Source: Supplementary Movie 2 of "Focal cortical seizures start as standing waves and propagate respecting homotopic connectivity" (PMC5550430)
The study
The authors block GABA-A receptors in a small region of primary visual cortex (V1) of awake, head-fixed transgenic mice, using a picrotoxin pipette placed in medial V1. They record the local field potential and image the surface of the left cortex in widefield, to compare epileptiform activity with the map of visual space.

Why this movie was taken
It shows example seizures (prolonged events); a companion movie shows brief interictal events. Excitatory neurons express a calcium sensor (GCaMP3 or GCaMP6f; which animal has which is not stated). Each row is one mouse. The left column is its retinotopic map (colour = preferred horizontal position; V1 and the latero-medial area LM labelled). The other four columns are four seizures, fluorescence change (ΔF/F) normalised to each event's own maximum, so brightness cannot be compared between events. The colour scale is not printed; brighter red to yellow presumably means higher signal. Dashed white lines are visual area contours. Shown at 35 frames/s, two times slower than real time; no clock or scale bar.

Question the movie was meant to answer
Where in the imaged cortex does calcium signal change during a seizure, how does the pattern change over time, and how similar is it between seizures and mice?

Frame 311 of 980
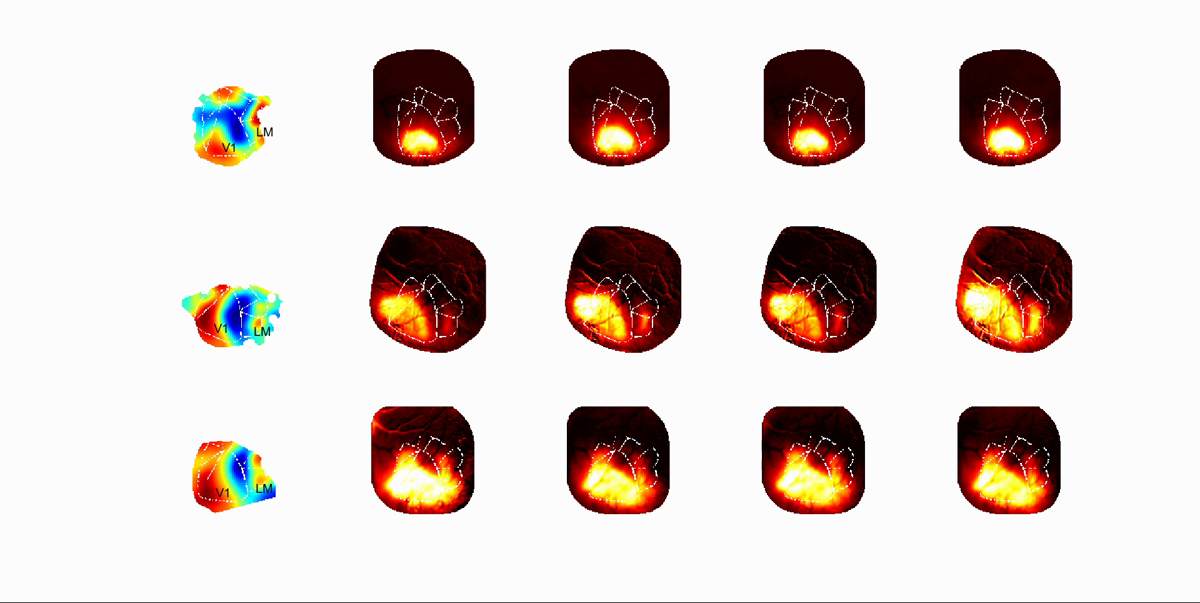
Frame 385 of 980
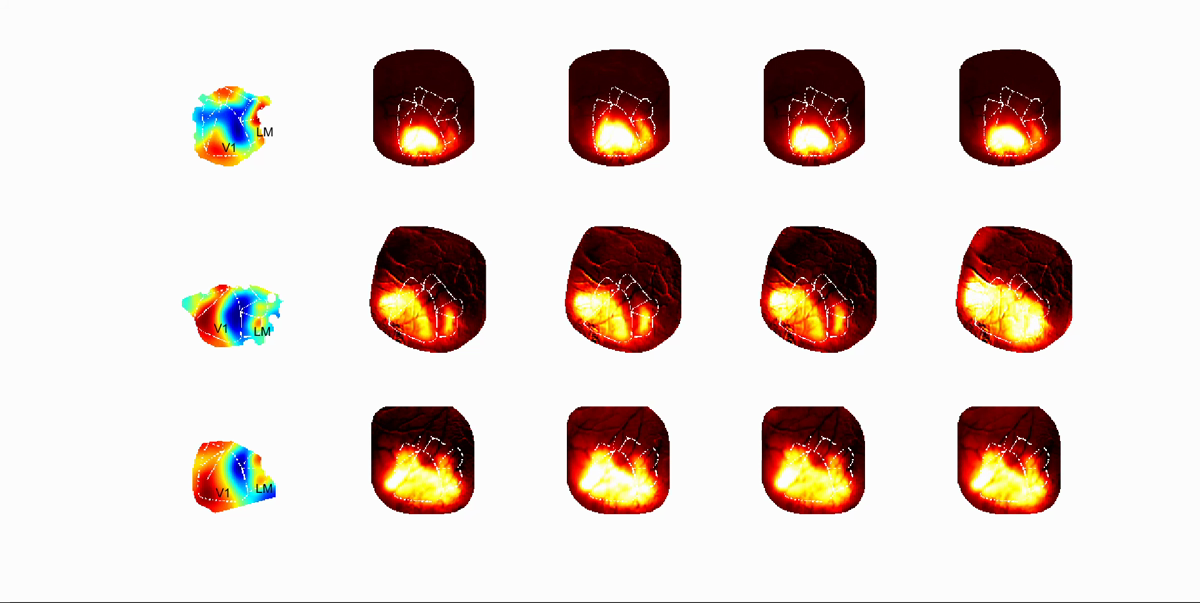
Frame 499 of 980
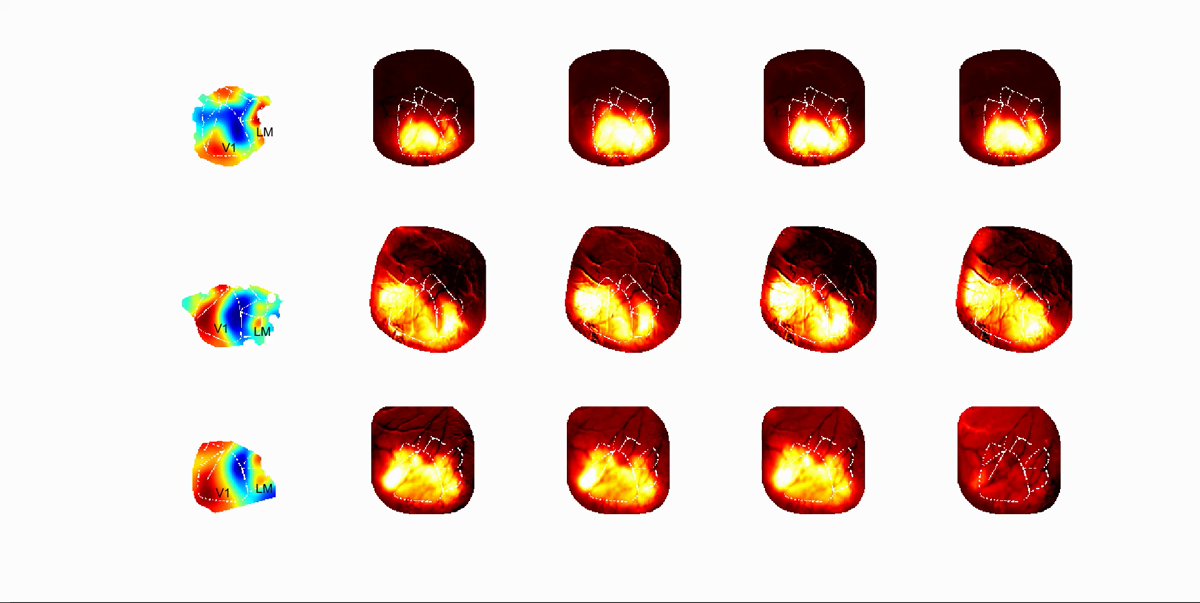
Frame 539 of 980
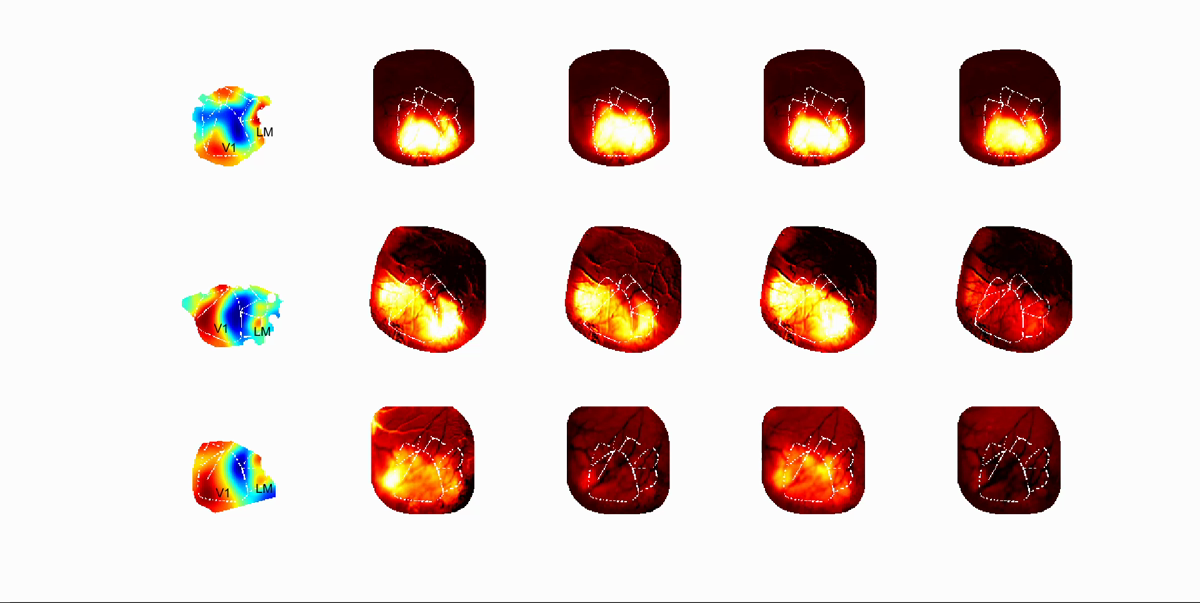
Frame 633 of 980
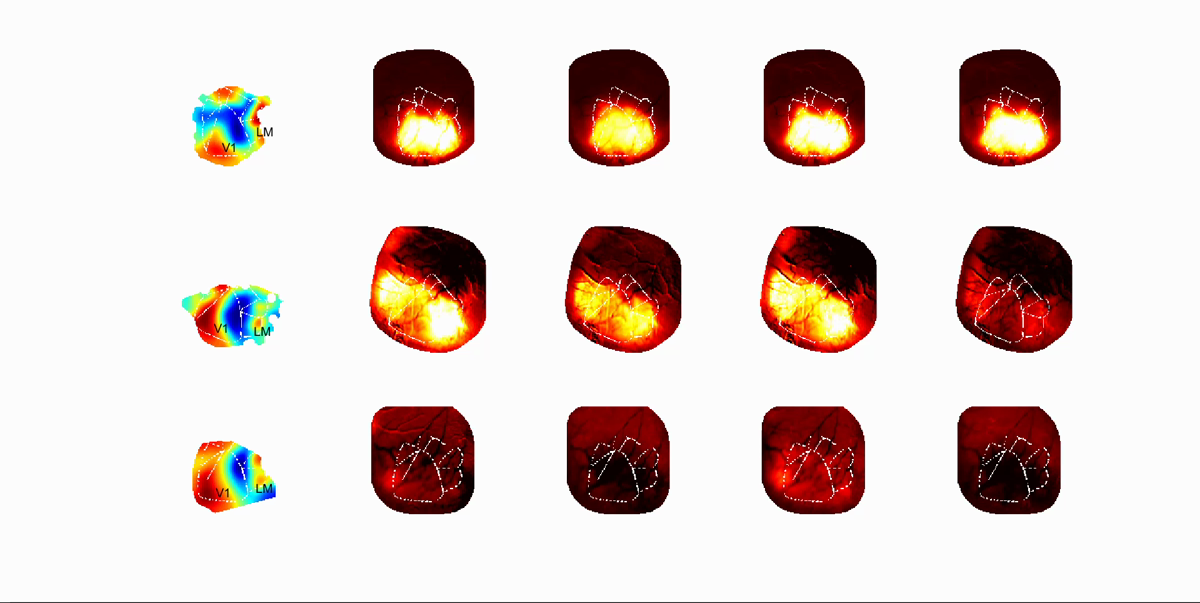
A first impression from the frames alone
Seizures that recruit LM or the border strip earliest tend to stop earliest. Seen: in the second mouse, LM lights first in event 4, then in events 2 and 3, and last in event 1. Events 3 and 4 end first, then 2, and event 1 is still unresolved at the end. In the first mouse, LM and the V1-LM strip strengthen first in event 2, which also stops first. In the third mouse, territory is broad early and all four seizures end before those of the other mice. This compares order within clips, so per-event normalisation matters less. Inference: wider recruitment may bring the network sooner to a shared stopping condition (potassium currents, synaptic depression, excess synchrony), so spread and self-termination may be linked. Caution: strip-filling order in the second mouse fits only partly (event 2 fills last but does not end last), and the sample is small.

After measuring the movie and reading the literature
Early seizure spread does not consistently predict early ending
In two of three mice, seizures that reached a second visual area sooner tended to stop sooner, but in the third mouse the order was mostly reversed, so these 12 chosen seizures support no general rule and leave the cause untested.

The decisive tests cannot be run here: correlation over all recorded seizures, ends read from the LFP, and silencing of LM. What follows concerns twelve author-chosen clips, plus one seizure in Movie 3.

The question was whether a seizure that spreads early from V1 into area LM, or into the border strip between them, also stops early. In 11 of 18 within-mouse pairs the earlier recruiter also ended earlier, in 6 it ended later, and 1 tied. In mouse 1 the order holds in 6 of 6 pairs: E2, E4, E3, E1 for LM recruitment and for ending. In mouse 2 it holds in 4 of 6; E4 reaches LM 85 frames (1.2 s) before E3, yet both end at frame 677, or 6 frames apart by a looser criterion. In mouse 3 it holds in 1 of 6: E1 and E3 recruit LM first and end last. The first reader counted mouse 3 as support only by comparing it with other animals. The reversal appears under all sixteen recruitment criteria, and the pooled test gives p 0.13-0.22. Timing the moment LM overtakes the focus, which ignores display scaling, gives the same signs.

Movie 3 adds a seizure whose contours match mouse 1 (correlation 0.55, against 0.17 and 0.20). Its LM reaches 60% of maximum 190 frames after onset, against 325-409 in the four mouse 1 clips, yet it ends after E2 and E4. The fastest spreader of five is not the first to stop. It still ends before E1 and E3, so the mouse 1 correlation remains positive at 0.7.

The time from LM recruitment to end is not fixed (164 to over 500 frames), so a countdown started by LM recruitment does not fit. Within mouse 1's clips, delay and remaining duration stretch together, as if the whole seizure ran at a variable tempo, but mouse 3 and Movie 3 do not follow.

All main figures and most supplementary ones were viewed; the paper gives durations (Fig. 2a) and invasion delays (Fig. 5) but I found nothing relating them. In PMC9280328, pathway and duration are in most subjects only weakly to moderately linked. The mixed result here resembles that.

Conclusion: the ordering is seen in mouse 1 and partly in mouse 2, and is reversed in mouse 3. It supports no general rule. The link to self-termination is untested, and a weak positive relation in the full data set cannot be excluded.

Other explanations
1. Wider recruitment hastens a shared stopping condition (the reader's inference). Needs: a within-animal correlation in all recorded seizures, LFP-defined ends, and LM silencing. None can be run here. For: mouse 1 and partly mouse 2. Against: mouse 3 reversal; Movie 3; M2 E4 recruits LM 85 frames before E3 but ends at most 6 frames earlier. 8%.
2. Tempo (elasticity): a seizure runs faster or slower through the same sequence. For: in mouse 1, LM delay and post-recruitment interval are both longer in E1 and E3, and mid V1, strip and LM give the same order. Against: mouse 3; Movie 3 reaches every stage early yet ends third. 15%, mouse 1 only.
3. Display artefact (per-event normalisation, saturation). For: white clipping exists. Against: own-maximum and LM-over-focus timings give the same signs. Under 5%.
4. Session drift (drug dose, seizure order, arousal) driving both. Not testable: event order, LFP and pupil are not given for these clips.

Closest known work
Nearest: PMC9280328 (opened, passages): human and dog intracranial EEG; within a subject, pathway and duration are mostly only weakly to moderately associated, subject-specific, and 'elastic' seizures follow one pathway at different rates. Same: within-subject comparison, inconsistent link. Differs: EEG network states, not recruitment latency of a mouse visual area. Left as new: only that latency and end disagree across three mice in these clips, which is a null result.
PMC8044138 (opened; only the abstract passage was useful): larger recruited area and power predict spreading depression, which then stops the seizure, in mouse neocortex. Same: recruitment linked to termination. Differs: area, not latency.
PMC10484289 (opened, passages): treats seizure evolution and duration as separately variable.
PMC11737237 (opened, passages): widefield seizure network mapping; nothing on latency and duration in the passages returned.
PMC6205102, PMC4555023 (not opened, abstracts): synchrony and seizure termination.
PMC5550430 (source): ingredients only.

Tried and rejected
Sixteen recruitment criteria for LM and strip: same sign pattern across mice. Per-pixel 60% delay maps; as a positive control these recover the published LM-before-border order in mouse 2. Area above 0.4 at five fixed times against end: -1.0 in mouse 1, -0.63 to -0.95 in mouse 2 (both favour the reader), -0.2 to +0.8 in mouse 3. Maximum area against end: -0.4, +0.32, +0.8. Cycle frequency at frames 300-440 was too coarse to use. Two mouse 3 results agree with the reader in sign: LM over V1 crossing, +0.8, set aside because the crossings fall near or after seizure end (515-957), and part of its recruited rim, red in the rho map. Mid V1 over focus in mouse 3 gave -0.95. End fractions 0.4 and 0.6 gave failed detections. The last frames of M3 E4 are flat filler after its end, harmless.

